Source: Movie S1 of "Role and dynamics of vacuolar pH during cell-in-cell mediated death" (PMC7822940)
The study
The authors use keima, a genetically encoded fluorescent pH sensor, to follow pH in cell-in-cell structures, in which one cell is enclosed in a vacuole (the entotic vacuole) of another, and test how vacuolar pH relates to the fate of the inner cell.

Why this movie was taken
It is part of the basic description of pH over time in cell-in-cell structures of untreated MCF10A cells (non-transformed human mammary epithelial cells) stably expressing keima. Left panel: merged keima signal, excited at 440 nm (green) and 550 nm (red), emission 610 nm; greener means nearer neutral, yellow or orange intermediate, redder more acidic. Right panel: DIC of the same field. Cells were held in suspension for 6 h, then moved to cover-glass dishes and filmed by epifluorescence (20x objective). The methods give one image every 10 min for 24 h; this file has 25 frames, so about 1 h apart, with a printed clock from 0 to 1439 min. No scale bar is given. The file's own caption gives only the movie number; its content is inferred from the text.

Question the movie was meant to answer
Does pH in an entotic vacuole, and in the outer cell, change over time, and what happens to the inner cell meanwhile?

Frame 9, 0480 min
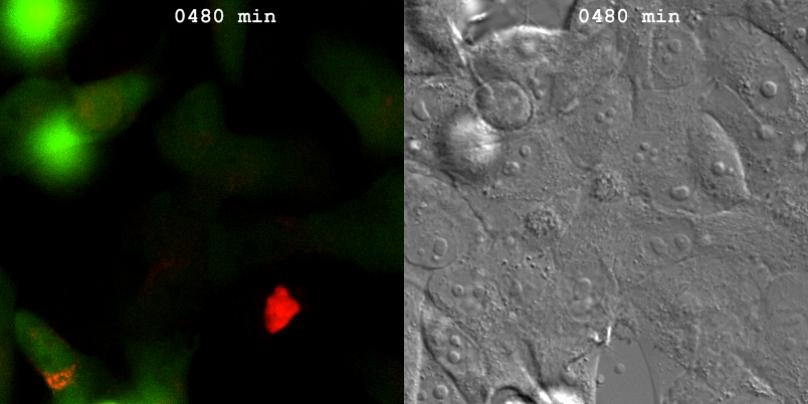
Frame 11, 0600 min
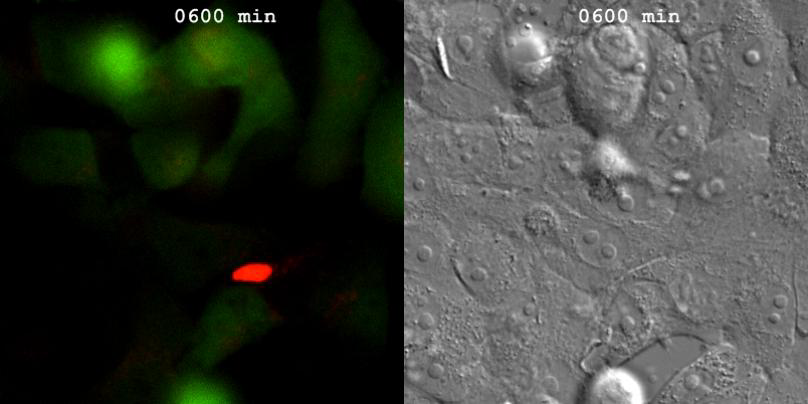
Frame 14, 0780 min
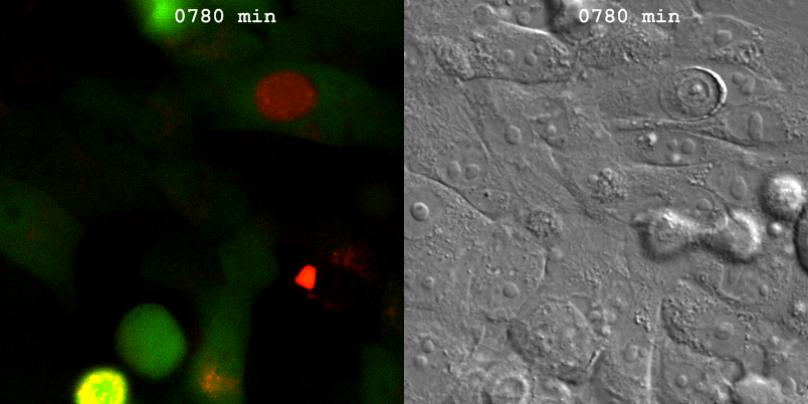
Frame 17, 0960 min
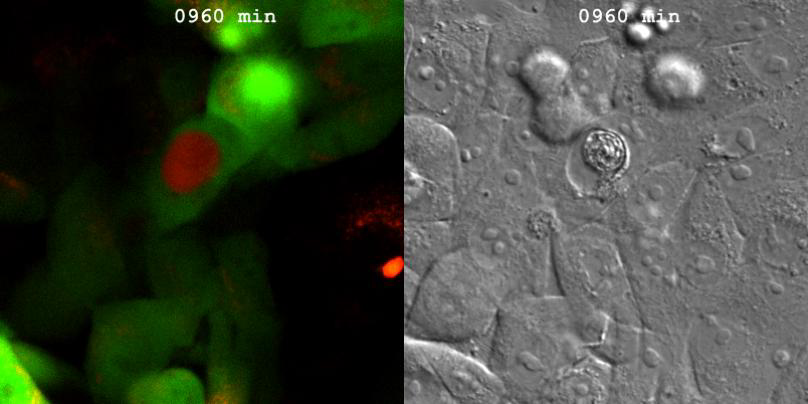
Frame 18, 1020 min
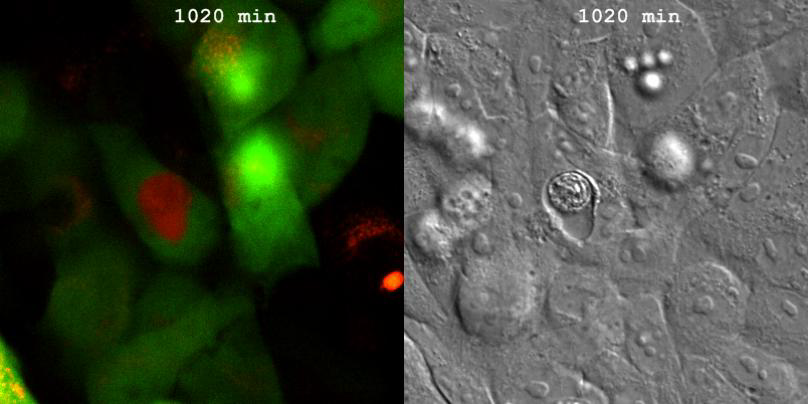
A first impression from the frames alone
Inner cell swells to fill its vacuole in the same hour that it turns acidic. At 660-720 min the inner cell is a refractile sphere of intermediate keima signal, separated from its host by a thin keima-free space. By 780 min the keima disc is larger (about 1.7-fold in area by my notes), strongly acid-weighted, and reaches the host border. DIC contrast collapses to faint rings around a small central body. By 840 min a dense granular ball has formed. The order swelling, then clearing, then condensation looks more like lytic death than apoptotic shrinkage. My inference is that the inner plasma membrane fails, so keima fills the vacuole fluid and reports its pH. If so, the fast acid step may partly be the moment the sensor meets fluid that was already acidic, rather than a sudden burst of proton pumping.

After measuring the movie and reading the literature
Dying inner cell's pH sensor fills its vacuole
In one cell that died inside another, the acidity sensor went from the inner cell's body to filling the whole surrounding vacuole in the same hour that it turned acidic, so readings before and after death may come from different compartments.

Two claims here cannot be tested with these movies: that the inner membrane ruptures (no membrane or permeability marker) and that the vacuole fluid was already acidic (no independent lumen probe). The one timing test available speaks against a sudden acid step.

Entosis usually ends with the host digesting the engulfed cell. The paper follows this with keima carried by the inner cell and calls the reading vacuolar pH. The question is whether the sensor stays in one place.

In Movie S1 (one cell) it does not appear to. At 660-720 min the inner cell is a keima-filled sphere beside a dark crescent. One frame later the keima disc is 1.59 times larger (1.5-1.8 across thresholds), the crescent is gone, and display red/green goes from 0.75 to 4.68 while the host is steady. The DIC outline of the vacuole grows less than the disc, and the visible body is small. So the sensor spreads; swelling of the cell is not shown.

At 960-1020 min the corpse is a granular ball at one end of a teardrop vacuole, and red fills the whole teardrop. Lumen-to-ball brightness is 1.03, 1.16, 1.22 and 0.93 at the four times measured: even filling, not consistently brighter lumen. Membrane failure is the simplest cause (about 65%); a dilated ghost membrane would look alike.

Movie S3 (one death, 10-min steps): the gap closes at 155-165 min as the LC3 ring appears, partly because the vacuole tightens; acid colour then builds until 195 min and partly reverses at 205 when the display scale jumps. The gap measure also fluctuates beforehand. Filling first, acid after, fits swelling before rupture, or mixing followed by continued acidification, better than instant contact with acid fluid.

Gap loss is thus seen in 2 of 2 entotic deaths with a visible gap. S2 shows keima around corpses by eye, but a septum persists. S5 is not decisive; the apoptosis in S4 gives fragments; the live cell in S6 keeps its gap to about 760 min.

The paper plots the acid step, apparently in this very cell (Fig. 2A, B; Fig. S3A), and accepts a broken membrane as a sign of death. I found no discussion of a change of compartment, and its cartoon keeps a gap at death. Lytic, lysosome-driven entotic death is already described. What remains new is a caution about the reading, resting on one measured cell. A lumen probe with a membrane-integrity dye would decide it.

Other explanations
(1) Inner cell swells with its membrane intact (or a dilated ghost), protons pumped by the host. For: S3 gap closes before most of the acid shift; septum persists in S2. Against: small DIC body at 780 min and keima far from the corpse at 960-1020 min, neither of which excludes a ghost membrane. About 25%; it could be a first stage of the leading account. (2) Active acidification alone, geometry unchanged. Against: area rises 1.5-1.8-fold at every threshold. Under 5%. (3) Vacuole contraction closes the gap. For: S3 outer-edge radius 32.5 to 29 px as the gap closes, and on to 24 by 205 min. Against in S1: keima disc grows and the vacuole does not shrink at that step. Likely contributor in S3, not S1. (4) Optical artefact (bloom, focus, rotation, out-of-focus light). Threshold sweep and steady host ring argue against; widefield blur can inflate lumen signal. Under 5%. (5) Apoptosis. The one apoptotic example (S4) fragments; no caspase marker for this cell. Under 5%.

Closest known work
Nearest: PMC7822940 (source, opened): same cell, same acid step, same hour of death, broken membrane accepted as a death criterion; differs in treating the signal as one continuous pH. PMC10907354 (review, passages opened): non-apoptotic death characterised by membrane rupture; LC3, then LAMP1 about 30 min later, before inner cell death; diffuse LysoTracker staining in inner cells on acidification; no sensor redistribution in passages read. PMC5624876 (passages opened): five stages in A431 and MCF7 with shrinkage from stage two; no filling event in passages read. PMC11024195 (epHero; abstract opening only): cytoplasmic ratiometric pH probe in dying target cells. The original LC3/entosis reports were not found and not read. Left as new: only the observation, in one measured cell, that the sensor fills the lumen, and the caution it implies for reading the curve.

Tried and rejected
Bloom: threshold sweep keeps the area rise. Automatic ray tracing of the S1 vacuole outline failed; outlines are by eye. S3 display scales jump between frames (host green 27 to 51 to 28), so only within-frame ratios were used; at 205 min they partly reverse (core/host green 0.39, red/green 2.21, from 0.21 and 4.38 at 195 min), together with another display jump. S5 filling was not measurable. Total keima mass was not used as a leak test because both bands depend on pH.

